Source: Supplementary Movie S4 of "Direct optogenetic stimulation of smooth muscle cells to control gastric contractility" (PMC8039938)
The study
The authors use mice expressing the blue-light-gated cation channel ChR2 fused to eYFP (chicken-β-actin promoter) and test what direct light stimulation of stomach smooth muscle does, in single cells, muscle strips and whole stomachs.

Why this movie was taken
It is a check of the image processing used for calcium imaging. An excised antral smooth muscle strip was loaded with X-Rhod-1, a red dye that brightens as calcium rises, and filmed at 50 frames per second; recordings cover 15 s after a 50 ms blue pulse. The strip can move, which can also change pixel brightness. Both panels show the same central part of one strip before carbenoxolone (CBX), a gap-junction blocker: left, original video; right, the same video after numerical motion stabilization (frames warped to match a reference frame). Grey values are not raw fluorescence: each pixel's changes over time are amplified and rescaled from 0 to 1. No clock or scale bar; which part of the recording is shown and the playback speed are not stated.

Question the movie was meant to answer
How do the spatial patterns of intensity change over time compare between the original and the motion-stabilized video?

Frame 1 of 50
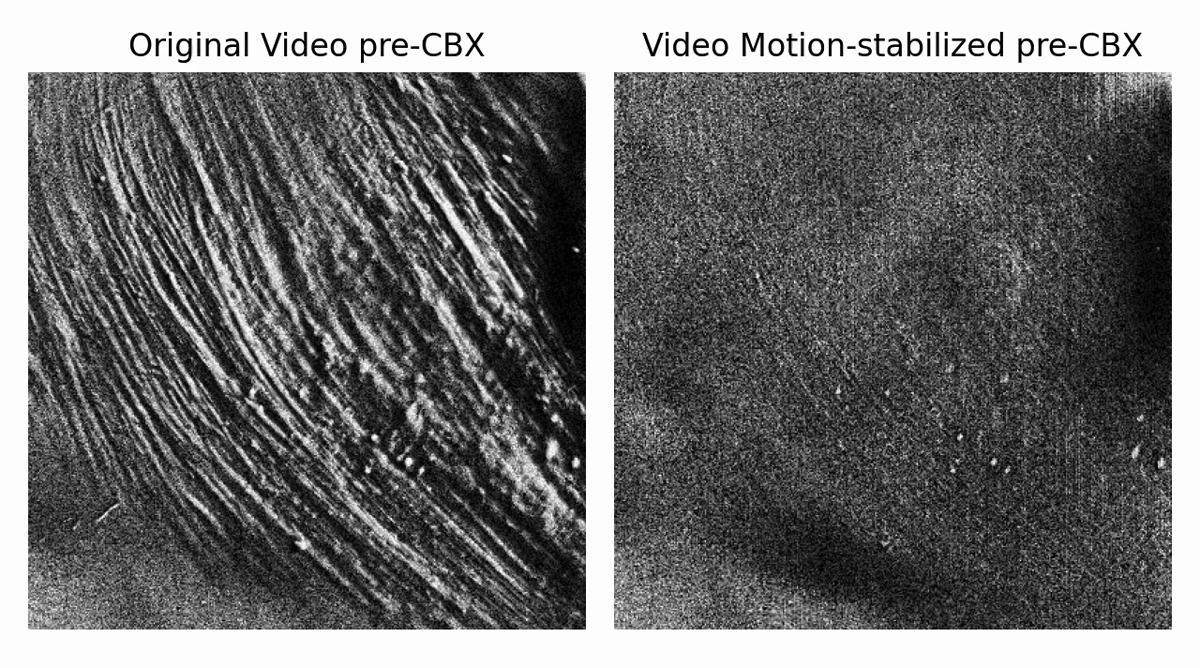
The antral smooth muscle consists of spindle-shaped cells packed into bundles and coupled by gap junctions, and here the bundles curve across the strip as long parallel strands. In the stomach, pacemaker interstitial cells of Cajal normally send slow waves into such muscle; depolarization opens L-type calcium channels, and calcium-calmodulin activates myosin light chain kinase to drive contraction. ChR2 lets blue light supply that depolarization directly. X-Rhod-1 should report the calcium rise, but contraction also moves the cells past the pixels. Carbenoxolone will later test how far gap junctions matter; here coupling is still unblocked.

The strip is probably displaced from its position at other times in the clip: in the original, bright and dark lines alternate along the fibres, as expected when textured bundles shift sideways. Nearly all of this striation disappears after stabilization, so it mostly reflects tissue position rather than neighbouring cells holding different calcium levels. What remains is fine noise with broad, darker regions near the strip's margins and no clear calcium front. The few persistent bright specks may be residual misalignment or local signal. Because each pixel is rescaled, grey level does not give absolute calcium, and the phase relative to the light pulse is unknown.

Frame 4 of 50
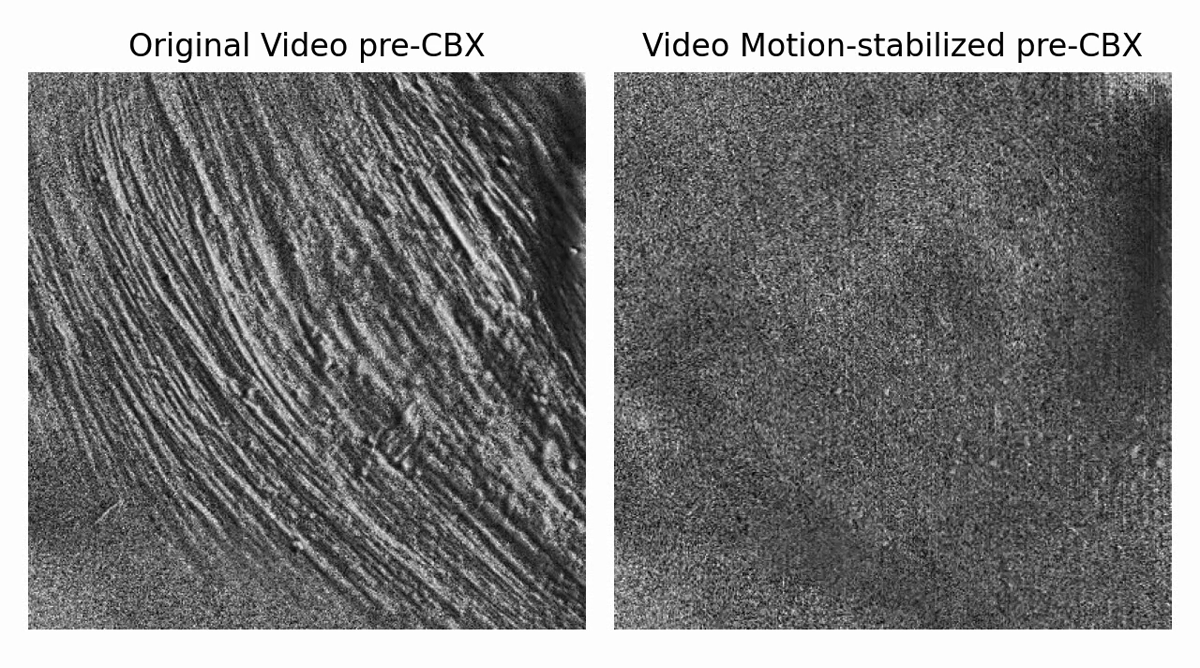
The muscle strip starts to respond, and its X-Rhod-1 signal and its movement begin together: both are nearly flat at frame 2 and clear by frames 3–4. A companion recording of the same frames shows the strip's right edge sliding inward and pushing the bundles sideways. Coupled cells starting to contract would do this, although relaxation or drift could look similar so far. Fibre striations in the unstabilized record lose contrast as bright and dark strands both move toward mid-grey, which fits textured bundles sliding past the pixels better than neighbouring cells gaining and losing calcium.

After stabilization, the tissue instead lightens broadly, the centre modestly and the lower border and right margin more, though the right margin remains far darker than the centre. No travelling front appears. A near-synchronous calcium rise is expected if ChR2 depolarizes many cells at once, but a change in focus or tissue thickness, or imperfect warping near the edge, could contribute. The bright specks fade in step with the striations, which makes residual misalignment likelier than local calcium release.

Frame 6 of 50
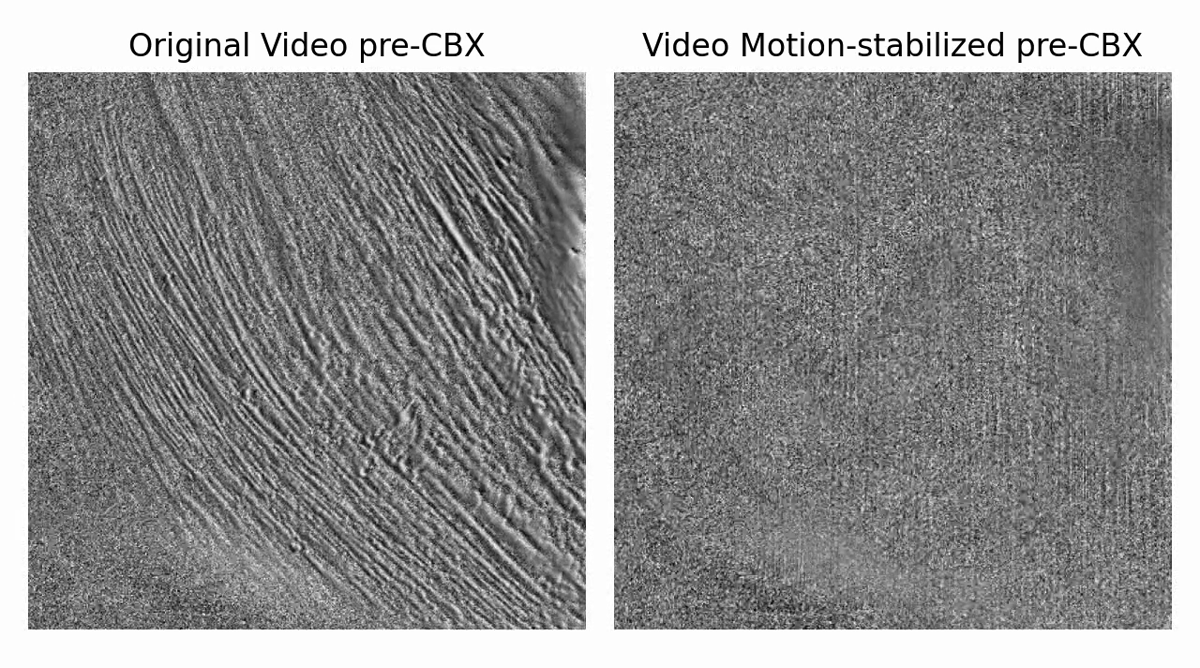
The muscle strip's broad X-Rhod-1 rise steepens while the bundles keep sliding, probably as contraction builds, though relaxation or drift would look similar. After stabilization the whole muscle lightens, centre included, and no travelling front appears. A calcium rise shared by many cells would look like this, as expected if ChR2 depolarizes them together. The right margin comes close to the central level, and the lower border of the bundle turns from darker to slightly lighter than its surroundings in both panels, so warping did not create it. The out-of-focus tissue in the corner just below darkens slightly meanwhile. Such opposite changes side by side suggest that thickness or focus adds to the signal at that border.

Unstabilized fibre striations weaken steadily toward mid-grey, as if the bundles were passing through the middle of their excursion. Beside the upper right margin, dark tissue gives way to a sharp bright patch that stabilization reduces to an even grey. The strip's bright edge lies there and is sliding inward, which explains most of it.

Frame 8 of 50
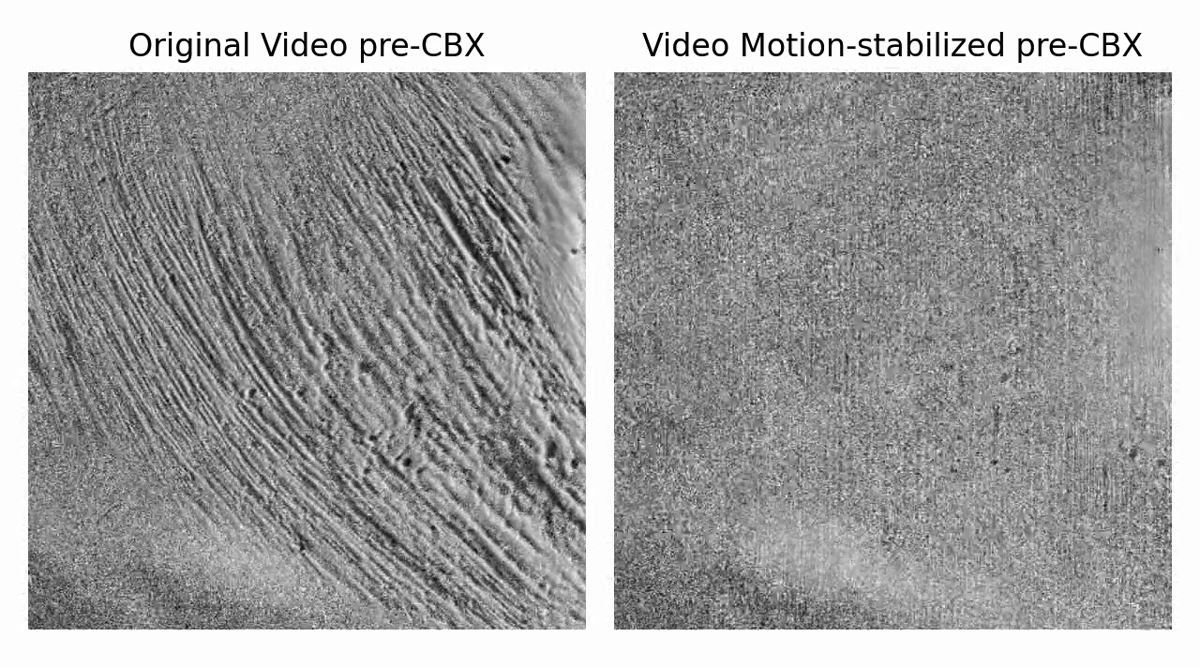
The muscle strip goes on brightening almost as a whole, although the rise begins to slow. After stabilization the centre lightens further, and the lower bundle border and the right margin now stand above it. A shared calcium rise in many cells, reported by X-Rhod-1, would look like this and would fit ChR2 depolarizing them together, with gap junctions perhaps evening out the response. Still, the tissue is moving, so focus, thickness or dye moving into view remain possible, especially at the right margin, where the strip's bright edge is sliding inward. No front crosses the strip.

The bundles have probably passed through mid-excursion: their striations stop fading and, toward the right margin, stand out as dark lines on lighter tissue. Small dark specks now survive stabilization there; like the earlier bright specks, they probably mark imperfect alignment rather than calcium falling in single cells. The right-margin patch brightens in both panels, so stabilization cannot remove all of the edge's contribution, or some of it is real signal.

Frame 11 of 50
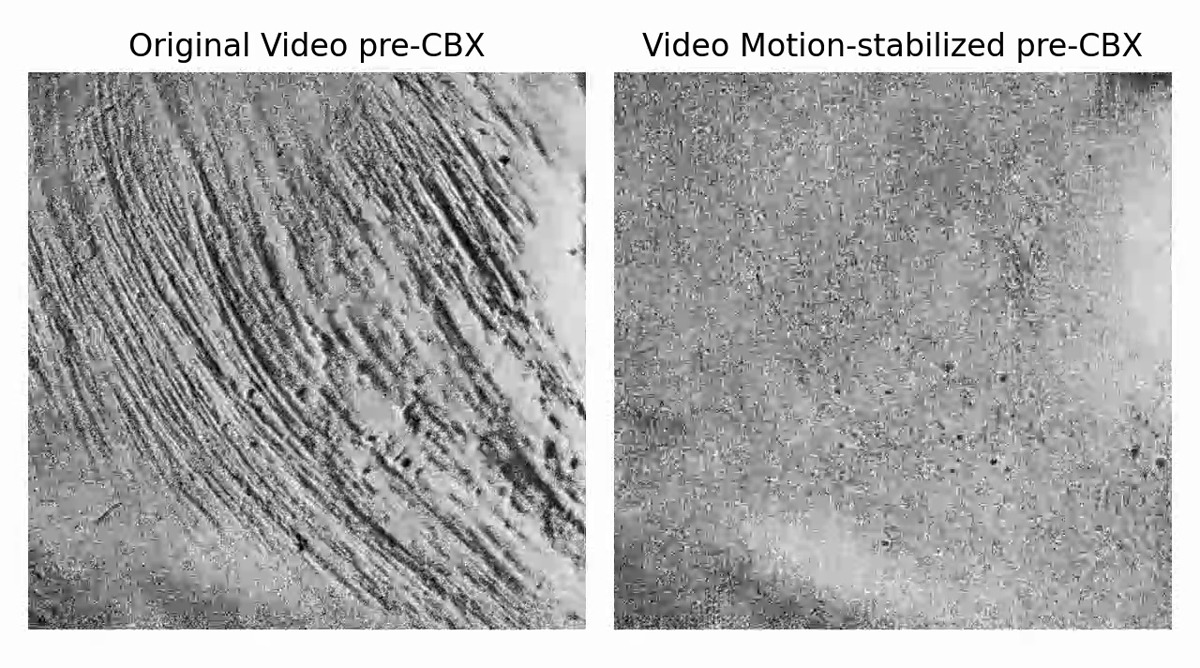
The muscle strip's broad rise is now slowing: the X-Rhod-1 signal still lifts across most of the stabilized tissue, but by smaller steps each frame. The right margin is the exception. It started darkest and rose later than the centre, and its bright zone keeps gaining and spreads somewhat inward, as the strip's bright edge would if warping follows it imperfectly. The lower left corner stays dark. Unstabilized tissue between the striations lightens too, so warping did not create the rise. ChR2 depolarizing coupled cells together would fit this better than a wave, as no sharp front crosses the strip.

The bundles keep moving away from mid-excursion, their dark and light striations steadily strengthening, and this movement slows together with the signal. Stabilization removes nearly all of these striations, leaving specks and a faint fibrous patch toward the right, probably misaligned texture.

In smooth muscle, calcium normally rises before myosin phosphorylation and force; in airway muscle the lag of initial force is about 0.5–0.8 s [PMC8363307]. Here signal and movement started within a frame of each other, so nothing suggests that movement came first.

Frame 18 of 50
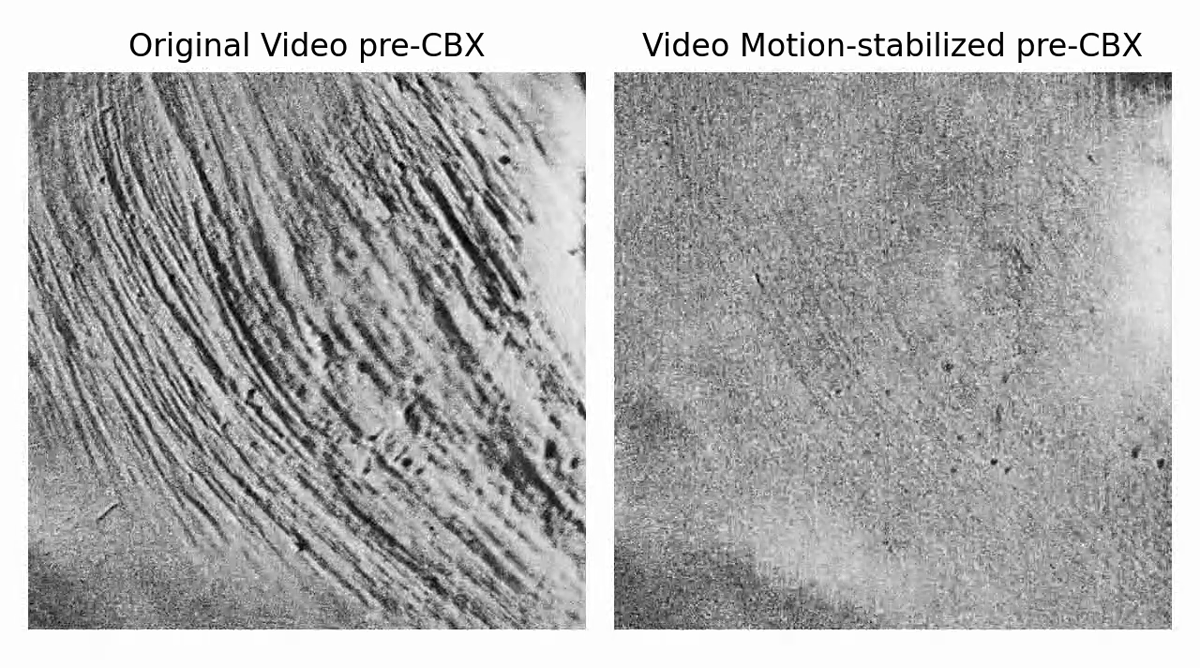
The muscle strip reaches the far end of its excursion around frames 14–15, lingers there and is just starting to ease by frame 18. In a companion recording of the same frames, the field has narrowed by about 1.5% across the visible bundles, with no measurable change along them, as the right edge moves inward. So contraction probably pulls across these strands. Muscle in another layer could do this, since the stomach's external muscle has longitudinal, circular and oblique layers [PMC8976817], or tissue outside the field could push them.

The broad X-Rhod-1 signal peaks at the same time and levels off, as calcium would if entry and removal by SERCA and membrane pumps roughly matched. In that companion recording the central muscle is about 3% brighter than at the start, while the blurred tissue beyond the lower border hardly changes. Compaction alone could account for perhaps half of this. The lower bundle border and lower right begin to dim by the end, while the left side holds. No front crosses the strip.

Faint lines along the fibres emerge after stabilization midway and weaken again, probably small warping errors.

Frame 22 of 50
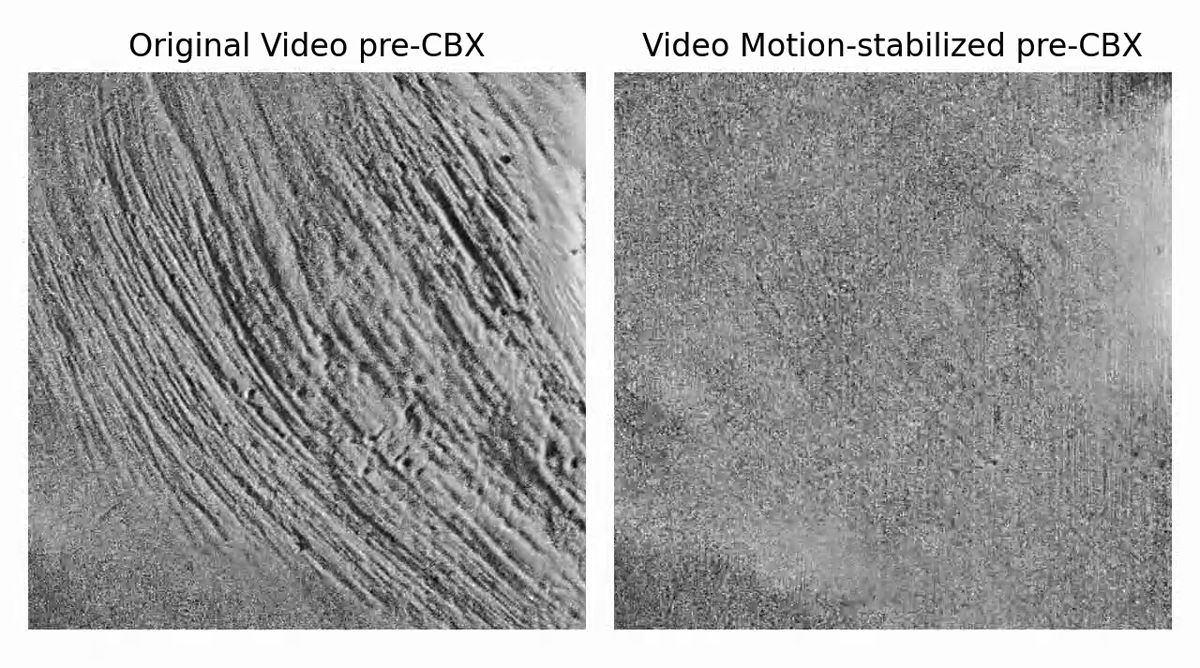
The muscle strip now probably begins to recover. The broad X-Rhod-1 signal falls gradually, and by the end most stabilized tissue is back near mid-grey. The right-margin bright zone shrinks toward the edge and dims, and the lower bundle border keeps fading. The background between unstabilized striations darkens too, so warping did not create the decline. Falling calcium would fit: ChR2 closes soon after a light pulse, repolarization shuts L-type channels, and SERCA and membrane pumps clear calcium. A return of focus or thickness toward the reference remains possible, and no front crosses the strip.

The bundles have probably started back from their far position. Their striations weaken, most clearly late, but keep the same dark-light pattern, so they have not yet passed mid-excursion. In smooth muscle, force can outlast calcium until myosin is dephosphorylated, but rescaled pixels cannot establish that lag here. The stabilized dark specks fade with the striations, again favouring misalignment over single-cell calcium.

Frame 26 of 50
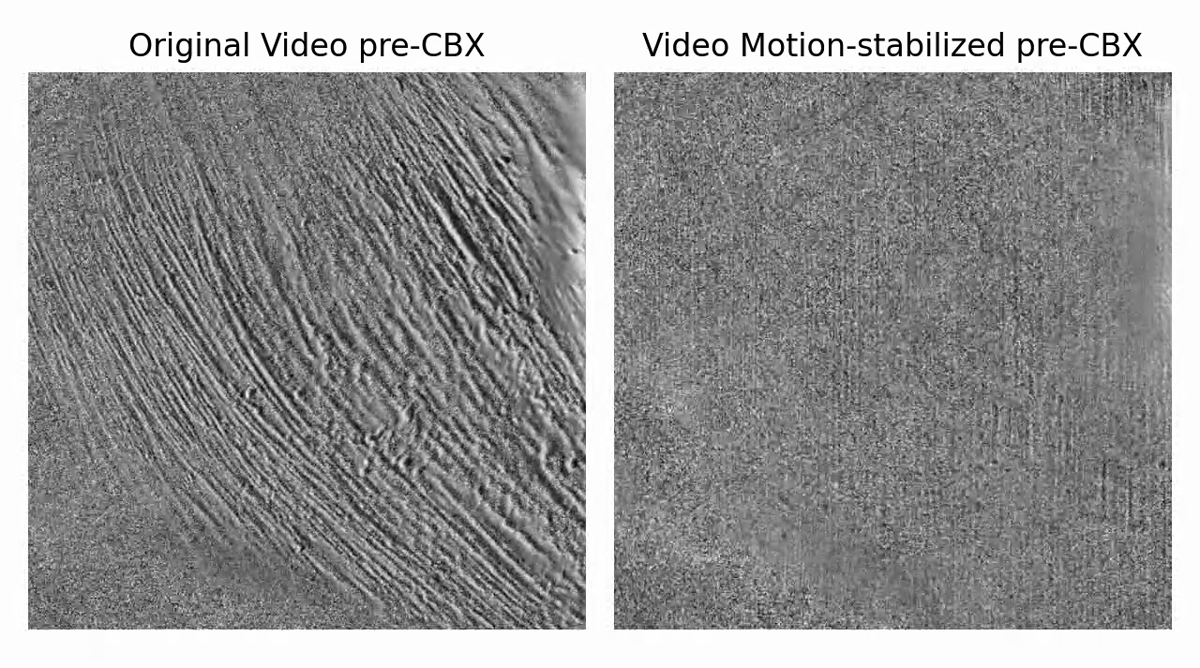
The muscle strip keeps recovering, and its broad X-Rhod-1 signal falls steadily. The stabilized centre darkens further, and the right margin fades toward it, leaving a lighter rim. Falling calcium, as pumps and SERCA outpace entry, would fit. The lower bundle border also loses its lightness while the corner below it rises slightly, so their contrast nearly disappears in both panels. These opposite changes still suggest thickness or focus at that boundary.

The bundles return nearly together. Unstabilized striations fade across the strip, most toward the upper left, where they sink almost into noise, but keep the same dark-light pattern. Upper-left tissue may therefore be slightly ahead in its return; uneven stiffness or attachment could explain this. By the right margin, unstabilized tissue is somewhat brighter than its stabilized counterpart, so part of that brightness is positional.

Signal and displacement have each lost about two fifths of their peak, the signal only slightly more. Calcium falling just ahead of mechanical relaxation would fit, but so would a signal partly shaped by the tissue's own compaction and release.

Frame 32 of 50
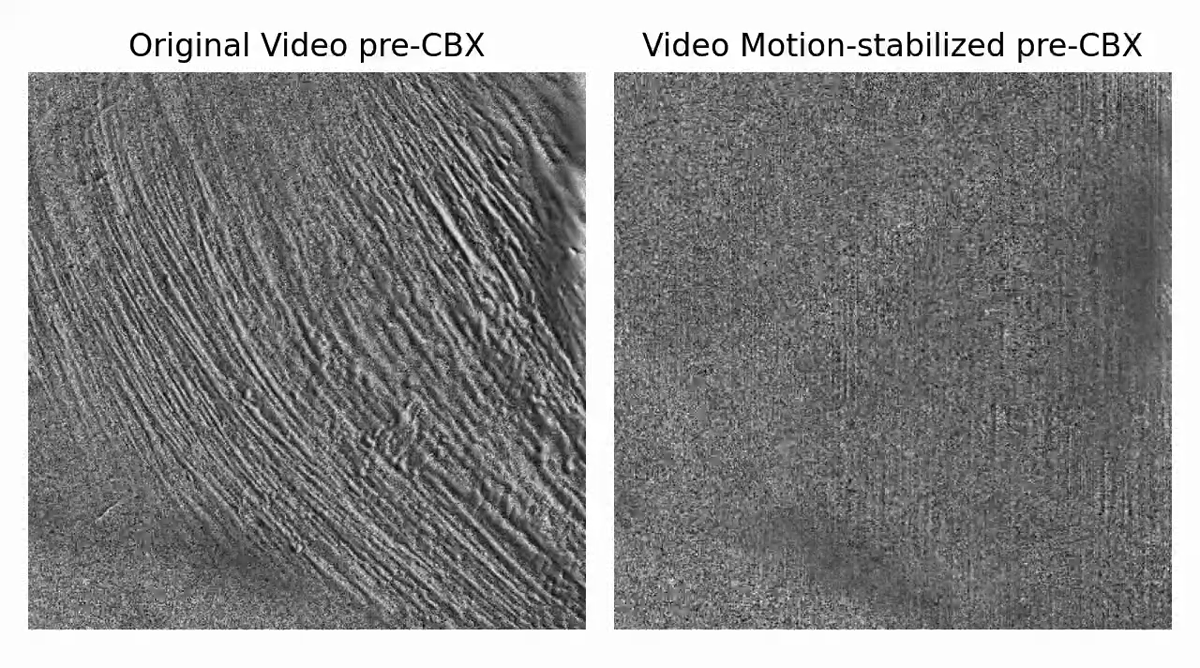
The muscle strip keeps recovering: its X-Rhod-1 signal sinks gradually below mid-grey across most stabilized tissue. The right margin, which rose latest and became brightest, now drops just below the centre, leaving only a thin lighter rim, and the lower bundle border drops below it at about the same time. The dark zones seen at the start are thus reappearing at both places, though far less dark. Calcium cleared faster than it enters would fit, but the darkening also appears in the unstabilized record, and a return of focus or thickness would look similar. No front crosses the strip. About a third of the central rise remains, and the bundles remain displaced by about two fifths of their greatest excursion.

Upper-left bundles, nearly lost in noise before, show fine striations again. They have probably passed mid-excursion. Near the right margin, light strands now stand out where dark ones dominated, so local contrast is reversing too, within a frame or two of the upper left. Bundles lower down stay striated throughout, which suggests small differences in tension, attachment or texture.

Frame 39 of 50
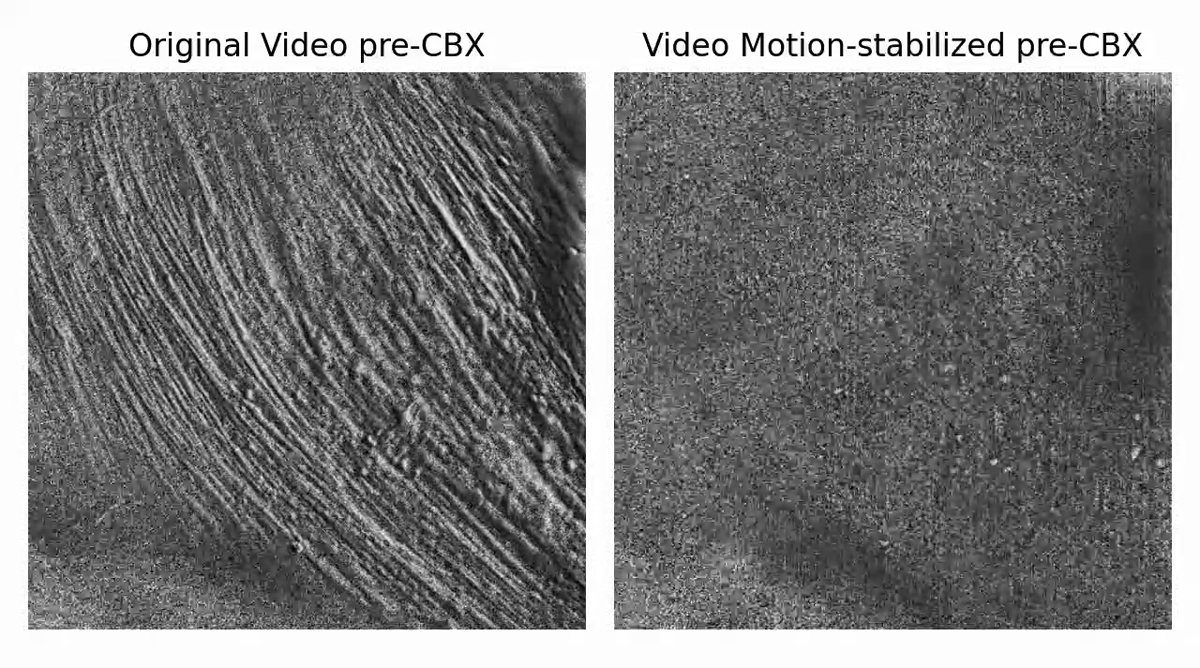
The muscle strip settles further toward its pre-rise state. Its X-Rhod-1 signal sinks slowly below mid-grey across the stabilized tissue, and the right margin and lower bundle border stay darkest, with the border's contrast against the lighter corner below increasing. Falling calcium, as SERCA and membrane pumps outpace entry, would fit. Returning focus or thickness remains possible, and no front crosses the strip. The far upper-right corner lightens instead, probably an edge effect of tissue movement or warping.

The bundles keep moving past mid-excursion. Unstabilized striations strengthen steadily, including toward the upper left, with light strands on a darker background, as if the tissue were nearing its starting position. Bright specks emerge in the right half of the stabilized tissue about midway through the interval, then persist in place. Bright specks were present at the start and dark ones during the far excursion, so their polarity follows position. That favours imperfectly aligned texture over local calcium release, which would more likely flicker on and off.

